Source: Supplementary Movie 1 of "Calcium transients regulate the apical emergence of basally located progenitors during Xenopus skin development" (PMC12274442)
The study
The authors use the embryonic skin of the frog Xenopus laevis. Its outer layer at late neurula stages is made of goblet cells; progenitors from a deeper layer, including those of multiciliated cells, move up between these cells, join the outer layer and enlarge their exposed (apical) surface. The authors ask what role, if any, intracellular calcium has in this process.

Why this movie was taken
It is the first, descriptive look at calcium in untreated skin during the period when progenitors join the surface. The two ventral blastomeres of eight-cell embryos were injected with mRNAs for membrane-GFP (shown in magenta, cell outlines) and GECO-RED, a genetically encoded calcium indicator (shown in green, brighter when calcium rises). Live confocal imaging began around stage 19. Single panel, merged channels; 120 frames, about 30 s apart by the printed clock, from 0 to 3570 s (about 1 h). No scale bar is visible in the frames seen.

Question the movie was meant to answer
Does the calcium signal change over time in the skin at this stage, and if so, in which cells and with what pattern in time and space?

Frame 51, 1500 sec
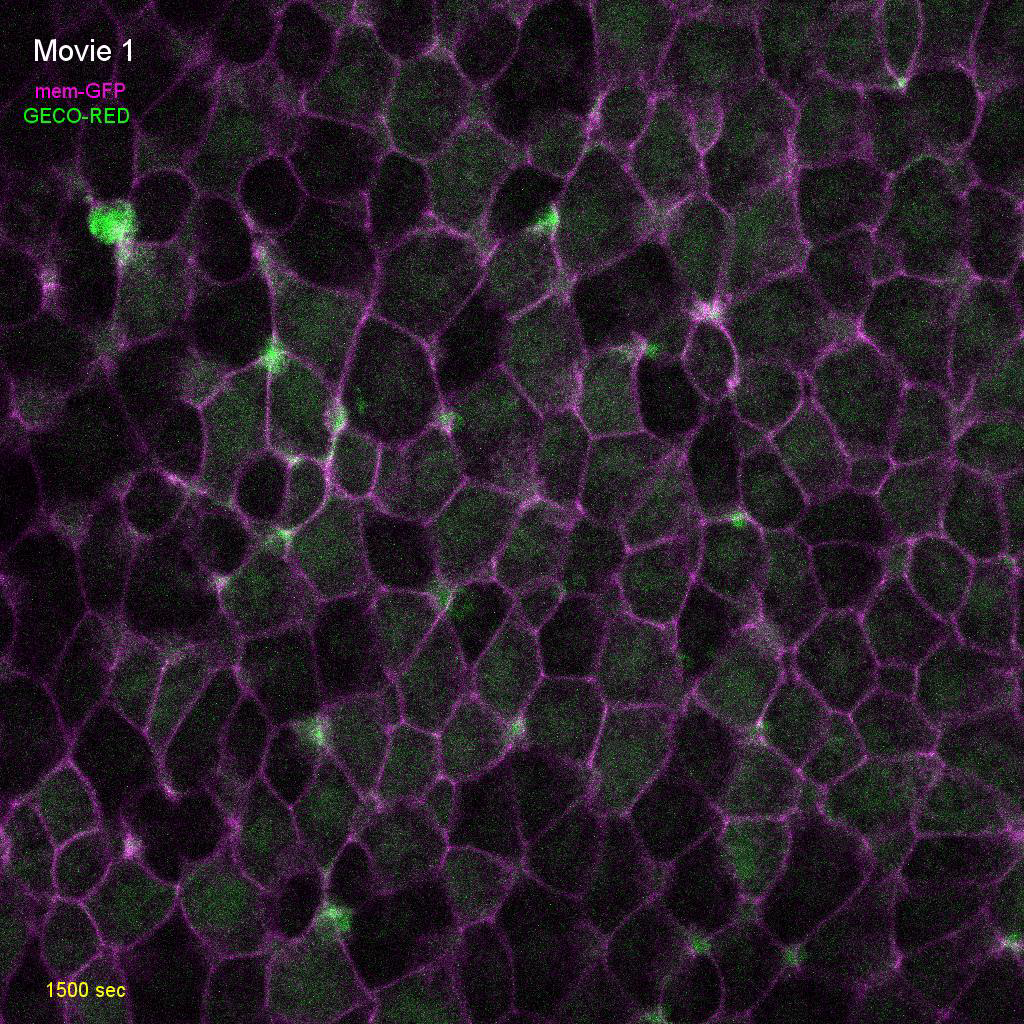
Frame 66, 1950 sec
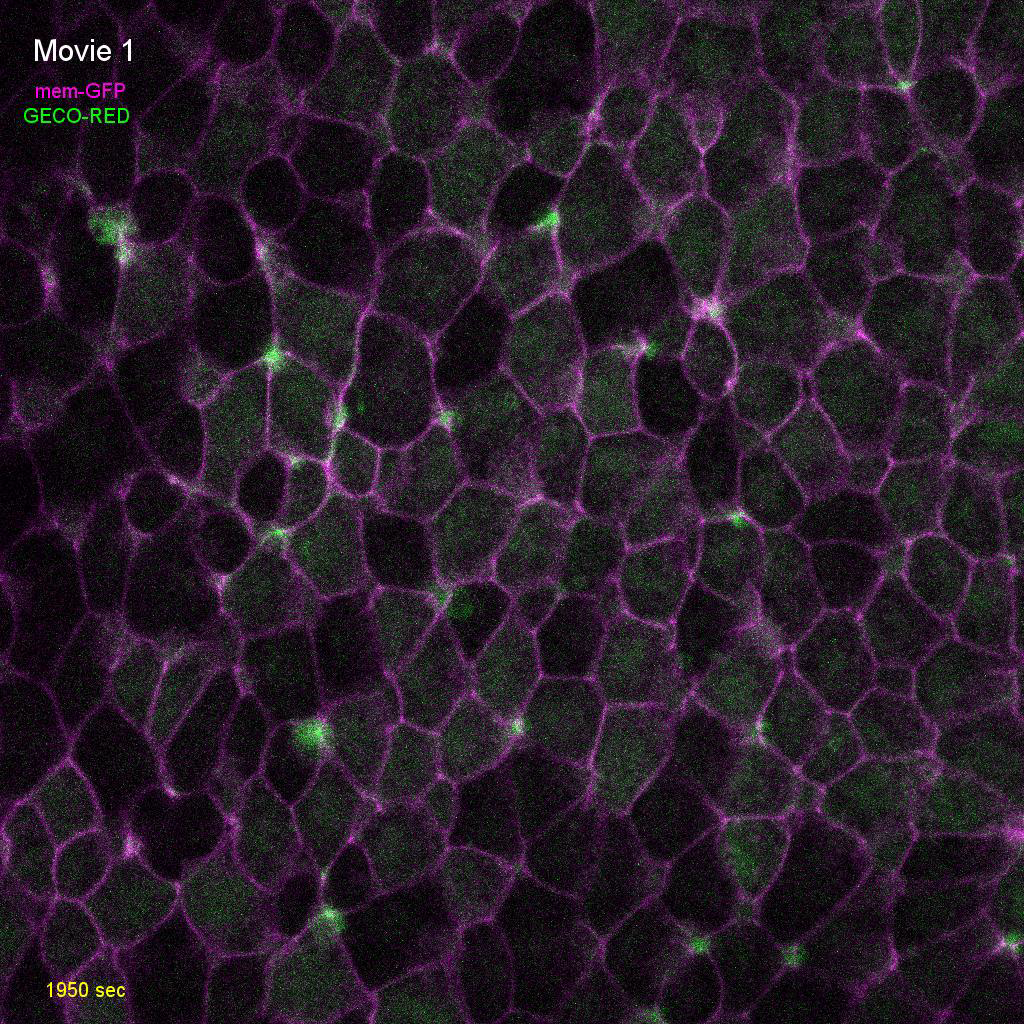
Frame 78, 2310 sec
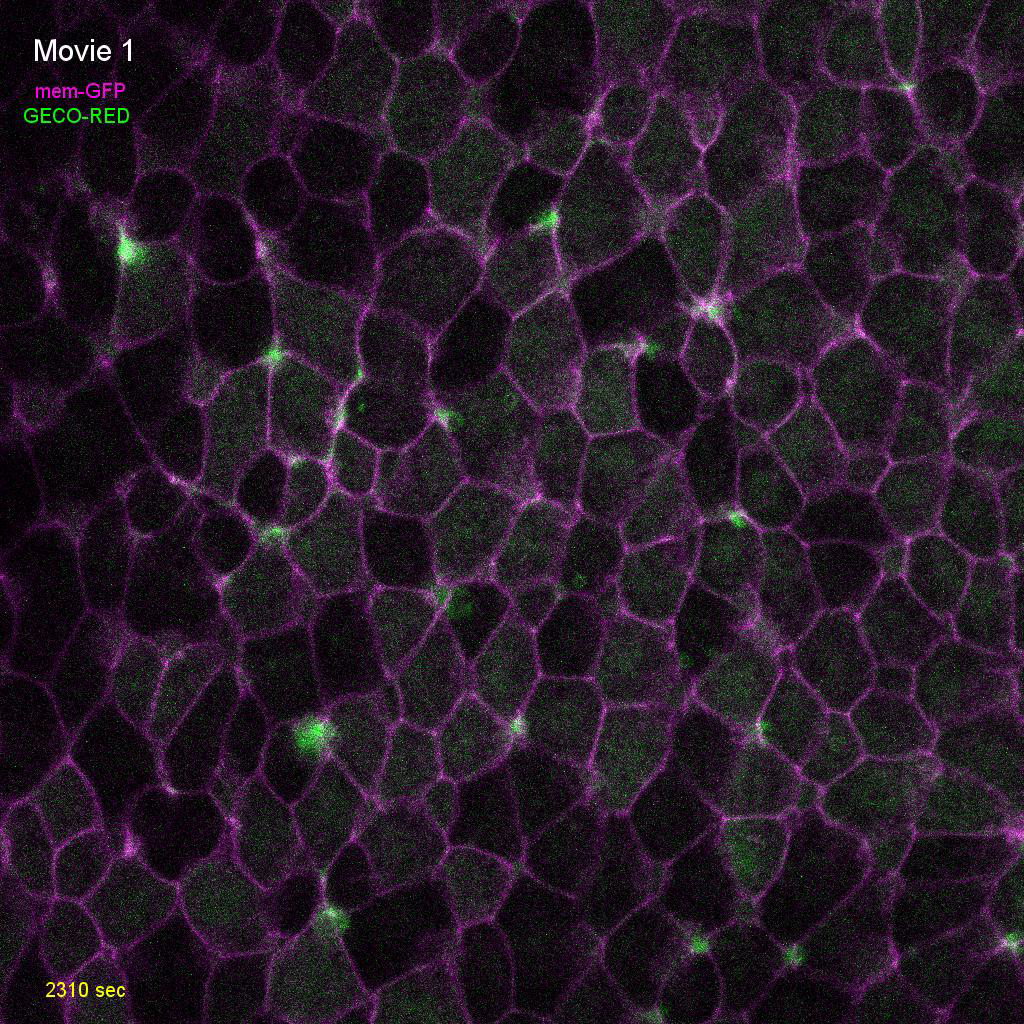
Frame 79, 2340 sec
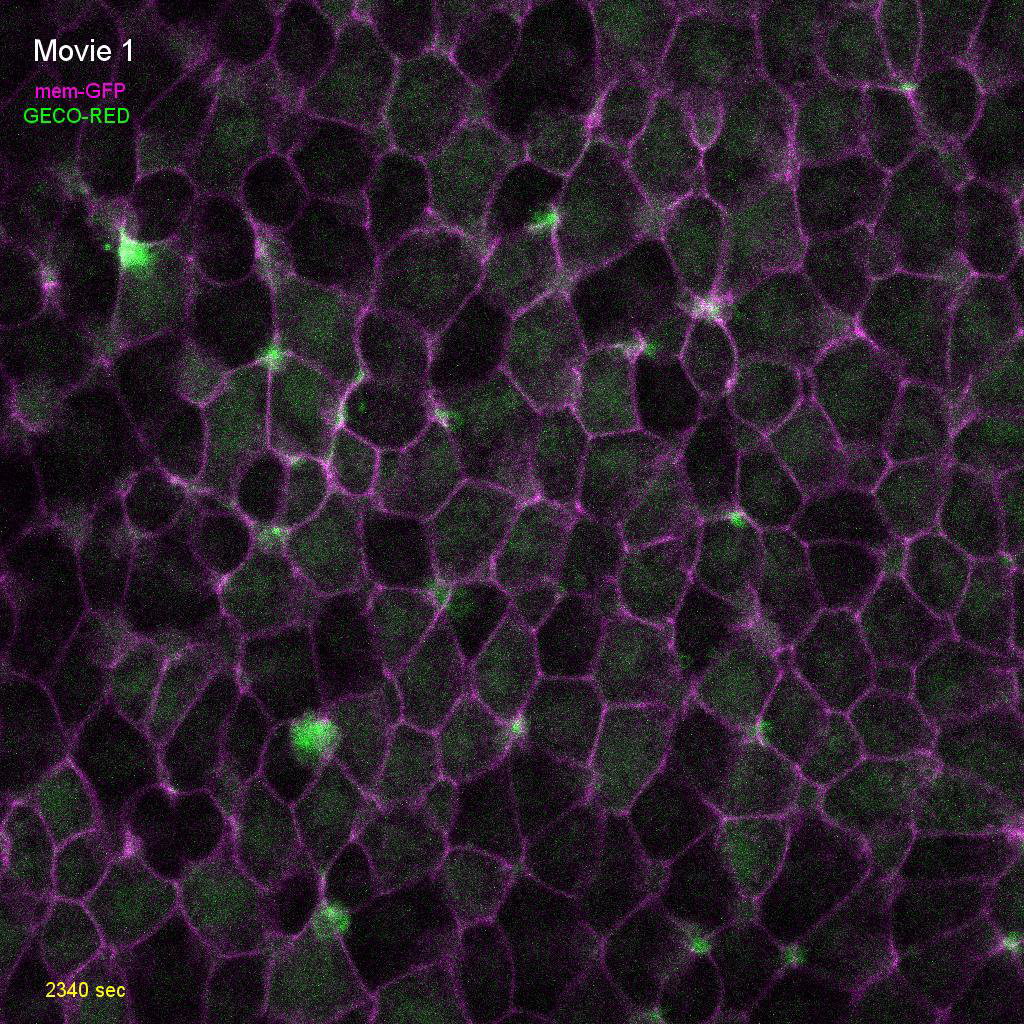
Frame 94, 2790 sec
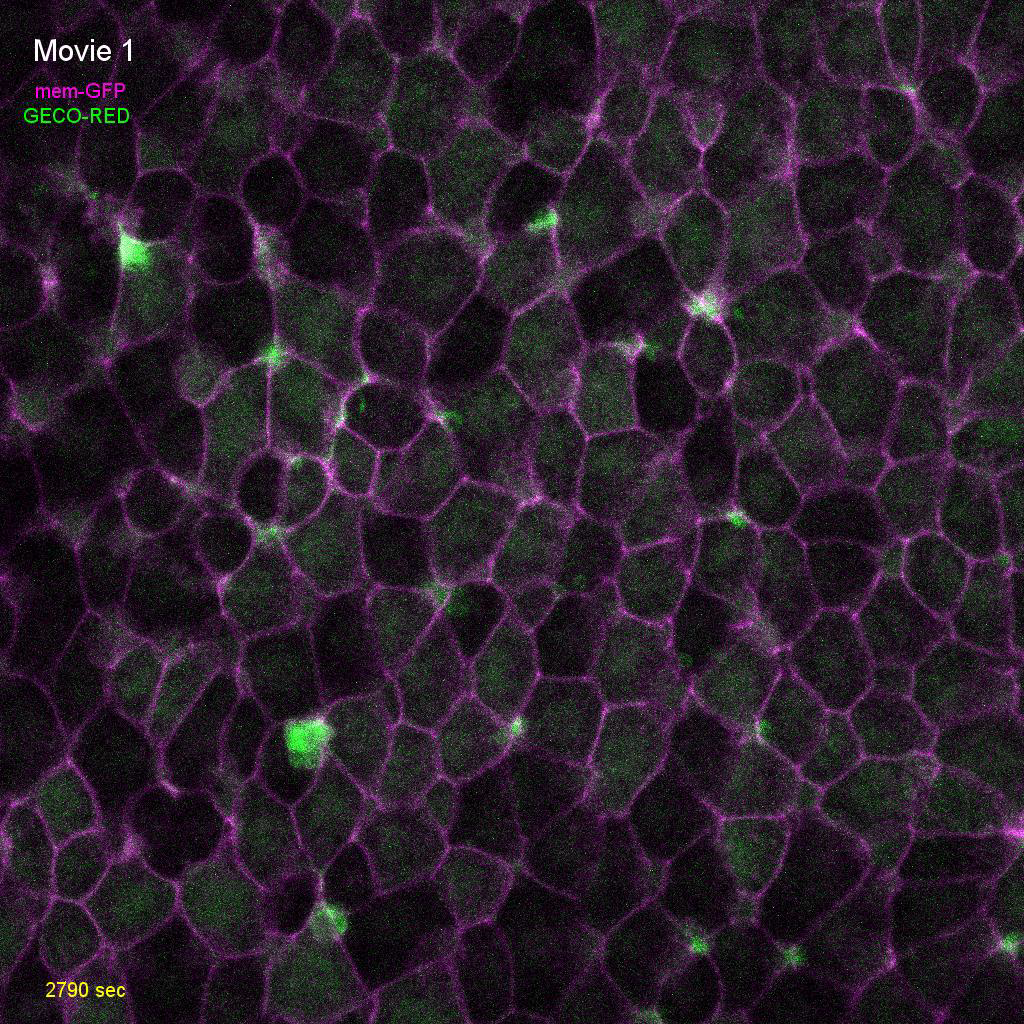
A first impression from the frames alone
The brightest compact cell rounds, turns patchy and vanishes, leaving ragged membrane and bright puncta: possible cell breakdown or remodelling rather than a simple calcium fall. Seen: the cell is angular at the start and rounded by about 900-1400 s. Its GECO-RED then becomes mottled, with dark holes (frames 55-66), and is nearly gone by frame 72. A small bright dot sits at its far end at about frame 62. From about frame 79 to the end, a few small GECO-RED puncta shift about in irregular membrane-GFP texture where the cell lay. The notes treat the loss as falling calcium or sinking and do not explain the puncta. Inference: sustained high calcium followed by rounding, internal holes and fragments would fit a dying or shedding cell, or a cell withdrawing processes. The adjacent vertex cell brightens as this one fades, so it could be responding to released contents or engulfing material. A healthy cell moving deeper and leaving vesicles or retraction fibres is also possible.

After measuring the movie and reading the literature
Bright skin cell fades, leaving ragged membrane
In frog embryo skin, one calcium-bright cell lost its calcium-sensor signal over about 14 minutes while membrane stayed visible in its place, became lobed and held a few moving bright specks, but one movie cannot show whether the cell was dying or only calming down and moving.

First, what could not be tested: there is no z-stack, no calcium-insensitive reference, and no death or cell-type marker. The cause is therefore open. Everything below concerns 1 cell in 1 movie; of 2 bright fading cells examined, only this one left the remnants.

Progenitors are joining the skin surface at this stage and many cells show calcium rises. The question was whether the brightest compact cell lowers its calcium or falls apart.

Seen: from frame 50 to 78 its GECO signal falls from 139 to 34, while a neighbouring goblet cell falls from 39 to 26. When the whole image brightens at frame 79 the cell rises only to 51. Rounding is mild and the outline becomes less solid. Dark holes are visible by eye, but two texture measures did not show them as a new change.

Membrane-GFP does not vanish. Its brightness follows the global drift; its area dips about 15% by frame 77, returns at the step and ends no smaller. It later becomes lobed, with one lobe growing and withdrawing, though part of that growth coincides with the step. Three GECO-only speck tracks lasted 13 of 14, 14 of 14 and 20 of 20 detection frames. Specks are not unique to this cell: 12 of 52 sampled detections were near it.

The first reader missed an abrupt change between frames 78 and 79, in brightness and beyond a linear gain change. Refocus or restart is my inference. The clear post-fade specks first appear there and cannot be dated, although a dot in frames 56-64 and a track from frame 99 lie in continuous footage.

The neighbour brightens from about frame 67, before the step, but most of the cell's loss came earlier and the summed signal is not conserved. Simple transfer is unlikely; response or coincidence remain open.

My best account is a live cell leaving a high-calcium state while moving and protruding (about 45%). Against it stand the specks, the apparent holes, and no later calcium rise in the patch. Death or engulfment is about 30%. Residual patch signal cannot separate low calcium from lost indicator.

Fig. 1B shows the cell unlabelled, and the passages and figures I read do not discuss its fate. The nearest opened paper reports lasting membrane remnants of lost MCCs, at much later stages. What remains new is one ambiguous cell, worth a z-stack with a death marker.

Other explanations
Death, breakdown or engulfment: about 30%. For: long bright state, apparent holes, sensor loss, moving specks, lobed membrane. Against: membrane area ends no smaller, slow loss, no visible wide scatter of fragments. Untested: no death or integrity marker; speck onset is undatable because of the frame-79 step.
Cell sinks or shifts and the ragged patch is another cell or overlapping lamellae: about 15%. For: depth unknown, step at frame 79, patch abuts the bright vertex, area dips about 15% before the step. Against: outline looks continuous in frames 60-80.
Transfer of cytoplasm into, or uptake by, the vertex cell: about 5%. For: frames 67-77 body loses 63 units, vertex gains 47. Against: the body falls 291 to 134 by frame 67 with no vertex gain, and the vertex appears to have its own outline and transient at frame 1.
Drift, bleaching or display only: about 5%. Against: loss far exceeds the reference.
Partial account for specks: general debris or aggregates; 40 of 52 sampled detections were elsewhere, including a persistent one at (361,408).

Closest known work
Nearest opened: PMC10482390 (passages). Xenopus MCCs are extruded basally or apically at about stages 38-48; basal extrusion leaves membrane-RFP remnants visible for at least 400 min. Same: frog skin, membrane persisting where a cell was lost. Differs: much later stage, no calcium sensor in the passages read, and death there is shown with caspase; here it is not. What is left as new: 1 cell at about stage 19 in which a calcium sensor fades while membrane and specks remain, cause unknown.
PMC12274442 (source, passages): same movie; reports transients, not this fate.
PMC9616887 (passages): MCC precursors move and probe vertices with filopodia; no calcium or specks.
PMC11942550 (passages): calcium bursts in MCCs; no cell loss in the passages read.
PMC13661273 (passages): myeloid cells disperse around stage 20 between and under ectoderm cells; a lead only, no identity evidence here.
PMC13522565 (abstract only): zebrafish epithelium clears apoptotic cells; relevant only if this cell is dying.

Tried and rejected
Global fading as whole cause: rejected by goblet and dark-cell references. Specks as random noise: rejected by 3 multi-frame tracks, but specks are not specific to this cell. Transfer to the vertex cell: signal not conserved over the main loss. Bleed-through test of retained indicator: inconclusive. Three hole tests gave no support: texture CV, texture persistence (same or higher before mottling) and interior minimum (invalid box). Exponential fit no better than linear. First ROI for the second cell missed it; redone.

